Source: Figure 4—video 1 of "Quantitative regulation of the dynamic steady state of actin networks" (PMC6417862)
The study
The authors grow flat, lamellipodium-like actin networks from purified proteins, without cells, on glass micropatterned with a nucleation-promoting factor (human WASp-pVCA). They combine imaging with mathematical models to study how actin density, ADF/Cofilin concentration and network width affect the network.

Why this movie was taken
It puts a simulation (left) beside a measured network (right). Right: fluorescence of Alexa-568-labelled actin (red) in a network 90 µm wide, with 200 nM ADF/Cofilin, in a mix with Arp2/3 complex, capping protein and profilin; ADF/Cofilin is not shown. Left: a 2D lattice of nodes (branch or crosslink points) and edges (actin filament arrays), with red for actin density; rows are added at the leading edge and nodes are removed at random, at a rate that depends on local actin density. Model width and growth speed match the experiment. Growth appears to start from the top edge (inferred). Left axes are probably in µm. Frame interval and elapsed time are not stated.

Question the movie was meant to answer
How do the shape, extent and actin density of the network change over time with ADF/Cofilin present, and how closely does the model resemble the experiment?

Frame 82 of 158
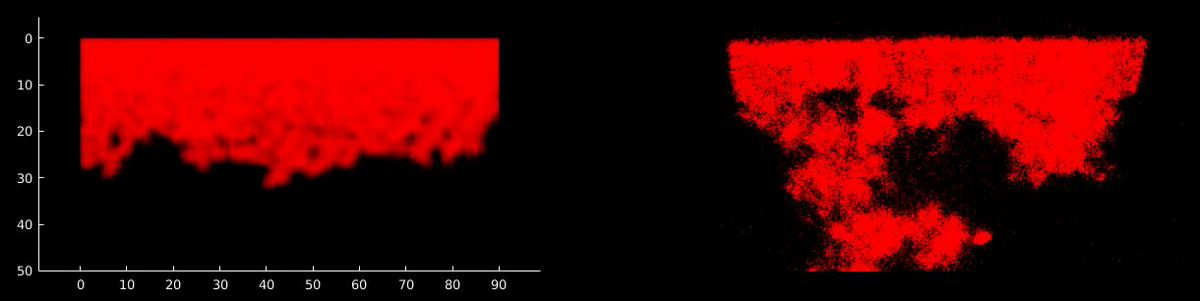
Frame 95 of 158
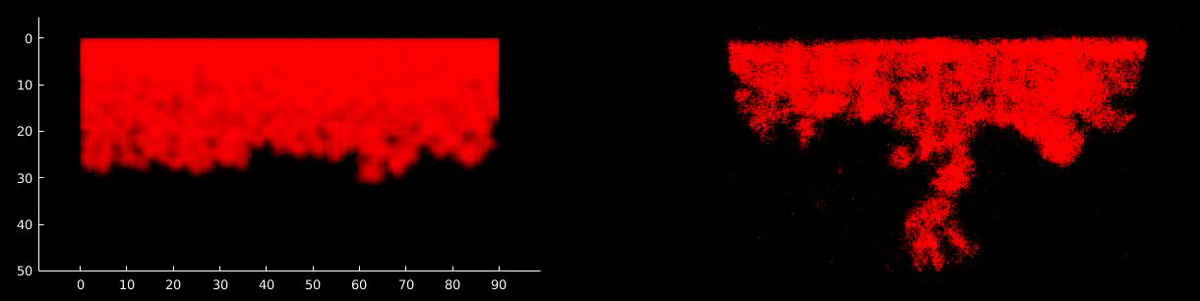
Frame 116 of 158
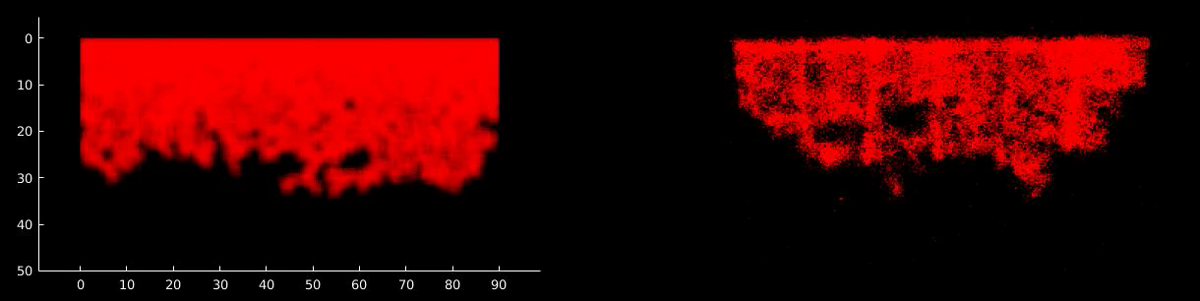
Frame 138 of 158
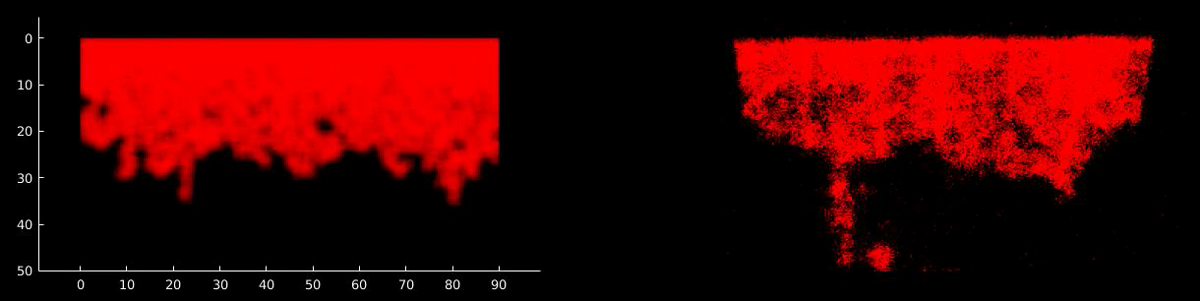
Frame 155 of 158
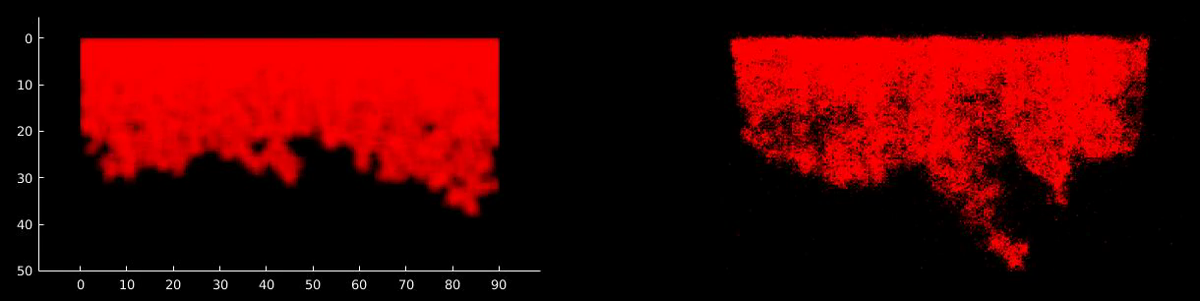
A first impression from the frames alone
A thinned actin bridge bows, parts at one end and re-orients while still attached at the other. Seen: the strand behind the enlarging hole bows from about 33 to 37 µm (frames 146-150), faster than growth would carry it. By frame 155 it is separated from the right tongue and hangs from the middle, reaching nearly 50 µm. A similar limb hangs from the left rear at frame 138, after the V-shaped bridge of frame 133, and a streamer hangs behind the middle at frame 95, after the right tongue shortened. Known: ADF/Cofilin severs and debranches ageing actin, and branched networks transmit force. Inference: mechanical connectivity outlasts much of the mass loss, so final release is a tether-failure event with flexible hinges. The lattice model, which deletes nodes at fixed positions, cannot represent this. Such tethers would set fragment size and release time.

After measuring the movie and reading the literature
Actin strand breaks at one end, then swings
Once in this movie, a strand at the decaying rear of an artificial actin sheet bowed outward, came loose at one end and swung about 40 degrees around the end that stayed attached.

Branched actin grows from the top strip and is carried downward while ADF/Cofilin is expected to weaken its older part. The question was whether a strand behind a hole really bows, lets go at one end and swings on the other. It does, once: of 13 attached limbs tested in this network, this is the only one that turned.

Four things the wider claim needs could not be tested: final release, because the movie ends; the cause of weakening, because ADF/Cofilin is not shown; the force behind the swing; and tether lifetime, because 158 frames hold only 37 exposures, 2 min apart by comparison with Fig 4A.

The event itself spans three exposures. From 142 to 150 the strand moved 3.0 and then 4.3 um per exposure, while the surrounding network moved 1.5-2.1 um. At 155 the gap to the right tongue is open at every grey level tested, in a brighter exposure. The frame-150 strand matches 155 when turned 40 degrees (0.876, against 0.543 unturned); unrelated exposures reach at most 0.79. With 16 altered templates the turn stays at 35-40 degrees, the fixed point stays at the strand's root, and the end swings 11.2-11.8 um. The strand remains joined to the body up to threshold 80 but not at 110. The 4.5 um chamber makes overlap in another plane unlikely. A different drifting piece is disfavoured, not excluded: loose fragments also move about 10 um per exposure.

The reader's precedents do not hold up as repeats. The V at 133 is three pieces, the 138 limb is barely connected, and neither could be matched as a moved limb; 9 of 13 limbs could not be followed to the next exposure. Other movies show ragged tails with ADF/Cofilin but no parting bridge.

So the interpretation is partly supported. In one strand a thin connection outlasted the other and acted as a hinge. That such tethers are usual, or set fragment size and release time, is untested.

The source reports holes and fragmentation and shows the loss of a narrow-necked limb in Fig 4A. Its lattice removes only pieces with no path to the leading edge, so it already has connectivity-controlled release, but no bending. Figs 2, 3, 5 and their supplements do not plot strand motion. Searches found no closer report; Reymann 2011 could not be read. It is a real, carefully measured, single addition to a known process.

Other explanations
1. A different drifting piece arrived by 155 (about 6%). For: loose pieces do move about 10 um per exposure (142-146 fragment), as far as the strand end moved. Against: rotated match 0.83-0.89 against at most 0.79 elsewhere, pivot at the root, similar summed signal, and the old strand would have to vanish at the same moment.
2. Overlap in another plane without continuity (about 5%). For: single plane, 20x dry lens. Against: chamber 4.5 um high; connected up to threshold 80.
3. Parting is thinning below the clipped display floor, with a faint link left on the right (about 10%). For: background clipped to black. Against: open at grey level 8 in a brighter exposure, and the strand moved away.
4. Elastic recoil as a contributor to the swing (about 25-30%). For: bowed before parting. Against: it bowed away from the strip, not as a taut strand would; no stress measured.
5. Stage drift (under 2%). Body, tongue and margins moved 1.1-1.3 um rearward and 0.2 um or less sideways in 150-155.

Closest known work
Nearest paper opened: PMC6417862 (the source, by passages and figures). Same: this network, holes, narrow-necked limbs, release by loss of connection to the leading edge. What is left as new: one strand that bowed, parted at one end and pivoted 35-40 degrees before release. 
Reymann et al. 2011 (cited by the source as the earlier direct observation of micron-sized fragmentation): not read; the id I tried, PMC3135479, was not in the collection and I cannot confirm it is that paper. It may show tethered pieces. 
Michalski and Carlsson 2010/2011: known only through the source; the search did not return them. 
PMC5608943 (opened by passages): same kind of reconstituted lamellipodia; passages found concern steering and filament bending, not fragmentation. 
PMC10638096 (opened by passages): review; fragmentation there is of single filaments. 
PMC9119625 (abstract only): connectivity versus rigidity percolation in actin networks. 
PMC10816697 (abstract only): branch dissociation accelerated by force.

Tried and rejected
Measurements against the reading: only 1 of 13 limbs turned and 9 of 13 could not be followed, so a general tethered stage is not shown; 133 is three separate pieces; the 138 limb is nearly separate; loose fragments move as far as the strand end did; at threshold 110 the strand at 155 is already separate and the hole at 150 already open; at 30 and above no faint link is tested since the display is clipped. In the census the 146-150 match beats its null only narrowly (0.93 against 0.90). 
Failed or unusable measurements: hole area, because the hole joined the outside at the threshold used, so no hole growth rate is claimed; centroid tilt in Fig 2-video 2, affected by debris and dim tails; simulated-panel block matching at the changing edge, though well-matched patches (0.95 or more) mostly moved 1.9-2.1 um with little sideways shift and one contrary edge match. 
Corrected from my first version: strand-end swing is 11.2-11.8 um, not my by-eye 9 um. 
Also rejected: the claim that the model cannot represent connectivity outlasting mass. It removes only pieces with no path to the leading edge, so thinly connected limbs can exist in it; it lacks bending and rotation.

